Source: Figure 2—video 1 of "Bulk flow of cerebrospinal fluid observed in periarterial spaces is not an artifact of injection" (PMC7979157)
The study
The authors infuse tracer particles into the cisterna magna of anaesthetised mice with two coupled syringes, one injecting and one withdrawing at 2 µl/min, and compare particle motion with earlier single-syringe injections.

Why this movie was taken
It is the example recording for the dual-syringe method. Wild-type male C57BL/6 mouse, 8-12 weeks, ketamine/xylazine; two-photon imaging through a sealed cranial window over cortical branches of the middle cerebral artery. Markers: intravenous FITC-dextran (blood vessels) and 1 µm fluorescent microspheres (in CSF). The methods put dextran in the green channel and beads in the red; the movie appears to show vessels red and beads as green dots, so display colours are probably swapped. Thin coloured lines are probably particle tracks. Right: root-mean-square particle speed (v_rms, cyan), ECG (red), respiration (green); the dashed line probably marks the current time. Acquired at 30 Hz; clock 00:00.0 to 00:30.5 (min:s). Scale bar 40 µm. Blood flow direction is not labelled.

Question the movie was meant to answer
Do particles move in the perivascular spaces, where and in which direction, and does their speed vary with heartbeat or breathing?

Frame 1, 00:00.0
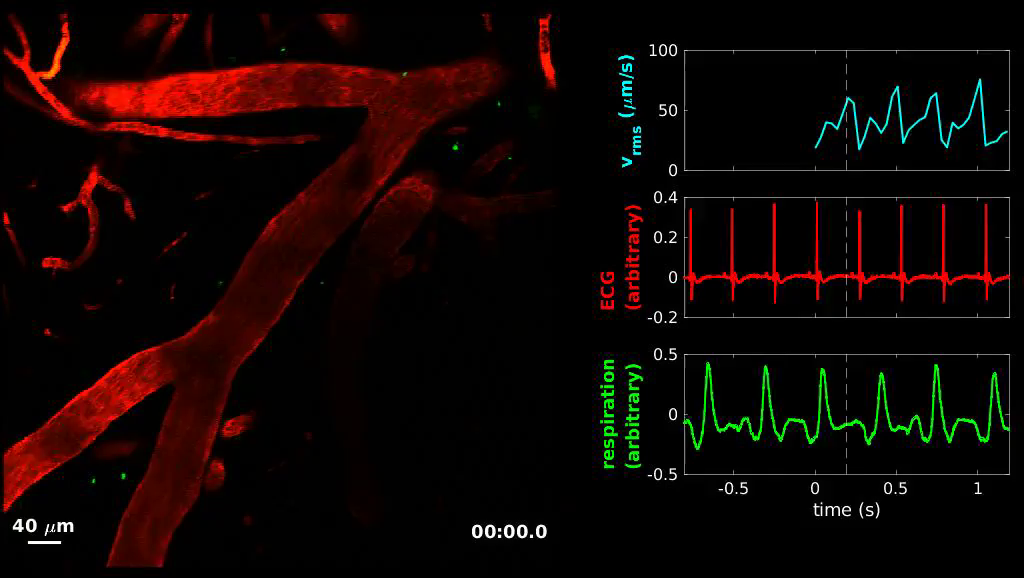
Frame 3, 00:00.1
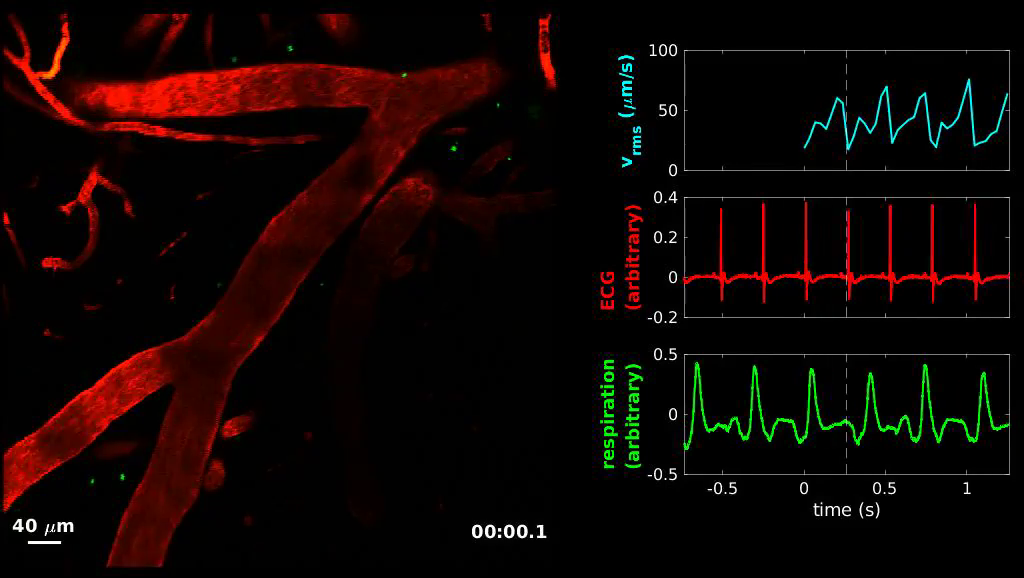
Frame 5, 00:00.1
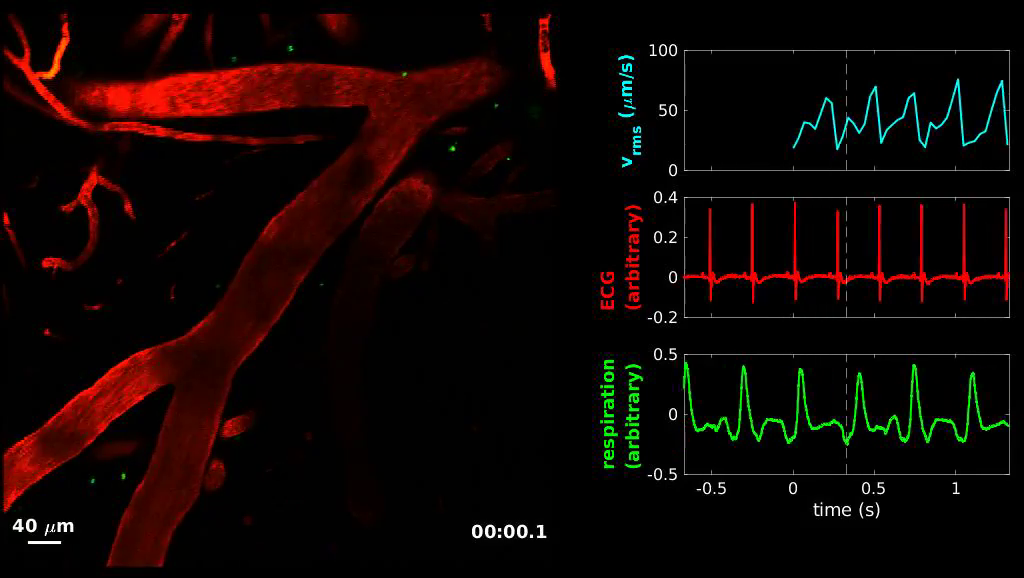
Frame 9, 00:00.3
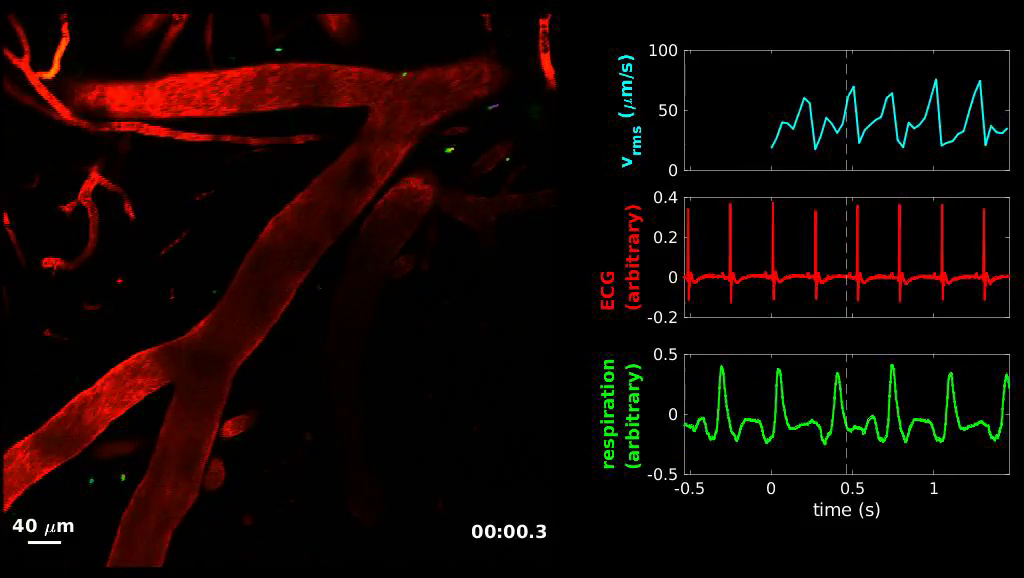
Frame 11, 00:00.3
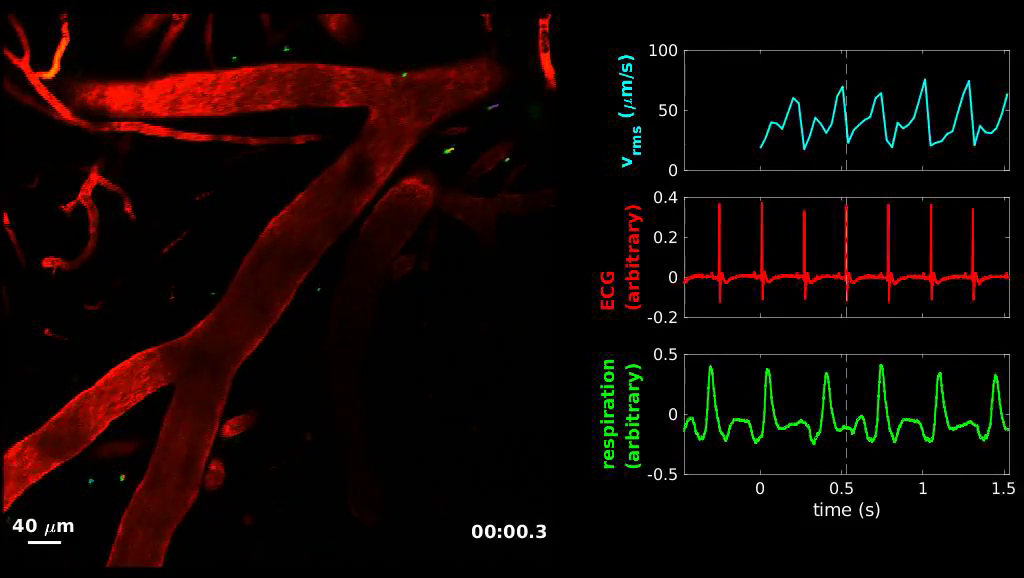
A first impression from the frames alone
Neighbouring channels of one arterial tree carry different flow modes: near-reversing oscillation and pulsed forward flow. Measurements in the notes show a bead beside the upper branch swinging about 20 µm each beat with small net drift. A bead beside the main segment runs forward at about 50-55 µm/s and hardly steps back. Both channels share the same heart, infusion and upper junction, so the ratio of oscillation to drift must be set locally, probably by channel cross-section, distal resistance, storage in a compliant downstream space, or bead depth. A single global pump or pressure source acting on identical channels would not predict this. A branch with high distal resistance but compliant storage could fill and empty each beat while passing little net flow.

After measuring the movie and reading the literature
Fluid sloshes beside one artery branch, streams elsewhere
In one 30-second recording from one mouse, three of three tracked beads along the top side of an artery branch swing back and forth with each heartbeat in step with the artery's width, while none of nine tracks along the parent artery, fed from the same junction, does more than a faint swing.

Three things could not be tested: another animal, bead depth, and conditions further out along the branch. What follows is one mouse, one plane, 30 seconds.

Cerebrospinal fluid beside pial arteries pulses with the heart and drifts downstream. Do neighbouring channels carry different mixtures, or were a few beads sampled by chance?

The contrast is real here. Along the top side of the upper branch, 3 of 3 tracked beads have oscillating speed at least 8 times drift; along the parent artery 0 of 9 tracks exceed 1.8. By 1.5-second windows, 27 of 27 against 0 of 20 exceed 3. Bead A swings 16-22 um per beat. Synthetic beads painted beside the parent artery are recovered accurately, with or without overlay lines, so a large swing there would have been seen. Background vessels barely move.

The split is not perfectly clean. Bead B's swing overlaps the parent's in amplitude, and the branch's lower side has a high ratio because its drift is slow. Its single bead moves in the opposite phase, so the unit is not the branch.

Sampling is unlikely to explain it: fast and slow top-side beads share similar ratios, and bead C gains its swing as it passes from junction (0 of 3 windows) into branch (5 of 5). A change of depth in C is not excluded.

Top-side bead position follows artery diameter almost without lag (3 of 3). In 6 of 9 parent tracks with resolved phase, velocity is roughly in phase with diameter instead. A fit to bead A predicts bead C's later stall and restart better than any of 391 time-shifted diameter traces, but there are only about two slow dilations, bead B does not follow them, and some parent and junction beads also change speed with them.

The cause is untested. Compliant storage behind distal resistance, the first reader's idea, fits the phase but not the antiphase bead. Wall motion is uneven: top edge near the junction, bottom edge further out. I infer wall displacement into an accommodating far end as main cause (45%); that the ratio is set locally is 80% likely.

The paper's text, four figures and supplements pool pulsation over the field. The nearest work opened, a bifurcation model, predicts a still junction and local displacement; Mestre 2018 shows backflow. What is left as new is the measured contrast in ratio and phase between neighbouring spaces. The search was limited and replication is needed.

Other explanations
1) High distal resistance plus compliant storage (first reader). For: displacement in phase with diameter on the top side, as a capacitive end would give. Against: the lower-side bead is antiphase and small, so one terminal load for the whole branch is not enough (rests on 1 bead). Distal conditions unmeasured. A sealed end is excluded, since net drift of 7-17 um/s continues. About 30% as sole cause.
2) Bead depth or sampling. Against: similar ratio in fast and slow top beads, 0 of 9 in parent, change in C with position. Not excluded: C may have changed depth on entering the branch, and only one plane is imaged. About 12%.
3) Bifurcation as a still point under plain wall expansion, as modelled in PMC7771676. For: amplitude grows from junction into branch in C. Against: no growth along about 440 px of parent flank. Probably contributes.
4) Lateral or rocking artery motion (also modelled there). For: edges move unequally along the length. Part of the preferred account; cannot be separated from it here.
5) Image shake, overlay lines, tracking error, raster delay. Against; raster delay at most about 46 deg (computed from a 33 ms frame) against a phase gap of about 80-135 deg. One A window was swapped with B and is discarded. Under 3%.
6) Different focal plane making wall pulsation look larger in the upper artery. Not excluded; affects the mechanism, not the bead motion.

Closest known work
Nearest opened: PMC7771676 (Daversin-Catty 2020, passages), a model of a bifurcating space. Same: flow stagnant at the bifurcation, wall expansion pushes fluid outward, artery motion displaces fluid within the space, outlet compliance shifts timing; so position-dependent oscillation is predicted. Different: simulation, no measured contrast between neighbouring branches or between sides.
PMC6242982 (Mestre 2018, passages): same preparation; pulsatile flow, sample tracks with backflow, stagnant bifurcations, reverse flow in one bifurcation, wall speed matched to pooled speed. Different: no branch-by-branch ratio or phase in the passages read.
PMC7308311 (Kedarasetti 2020, passages): simulated wall/fluid phase; no branch comparison in those passages.
PMC9941497 and PMC12012223: seen in search, not opened.
Left as new: the measured contrast in ratio and phase between neighbouring spaces in one mouse, and position following diameter in one of them.

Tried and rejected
Against my reading: bead B barely improves with the slow-diameter term (16.5 to 16.1 um). Slow speed against dD/dt as a tree-wide rule fails: L1 r=-0.02, R2 r=-0.61, LL2 r=-0.96, R0 0.27; but it is positive in C 0.87, J 0.81, R3 0.79, R5 0.77, L2 0.78, LL1 0.85, so slow modulation is not peculiar to the upper space. A whole-branch reading fails (lower side antiphase). Two lower-daughter tracks (LL1, LL2) swing 0.8 um at ratio 1.3, so they do not join the top side.
Failed measurements: first detection filter; first trunk diameter (redone); lower-right and trunk_up edges unusable; beads E and F too few detections; bead A after frame 300 faint (6.5 um against null 2.5). Mann-Whitney on beads (p 0.009) is not relied on: one animal, hand-seeded tracks. Respiratory drive not supported: beads peak at the heart rate.

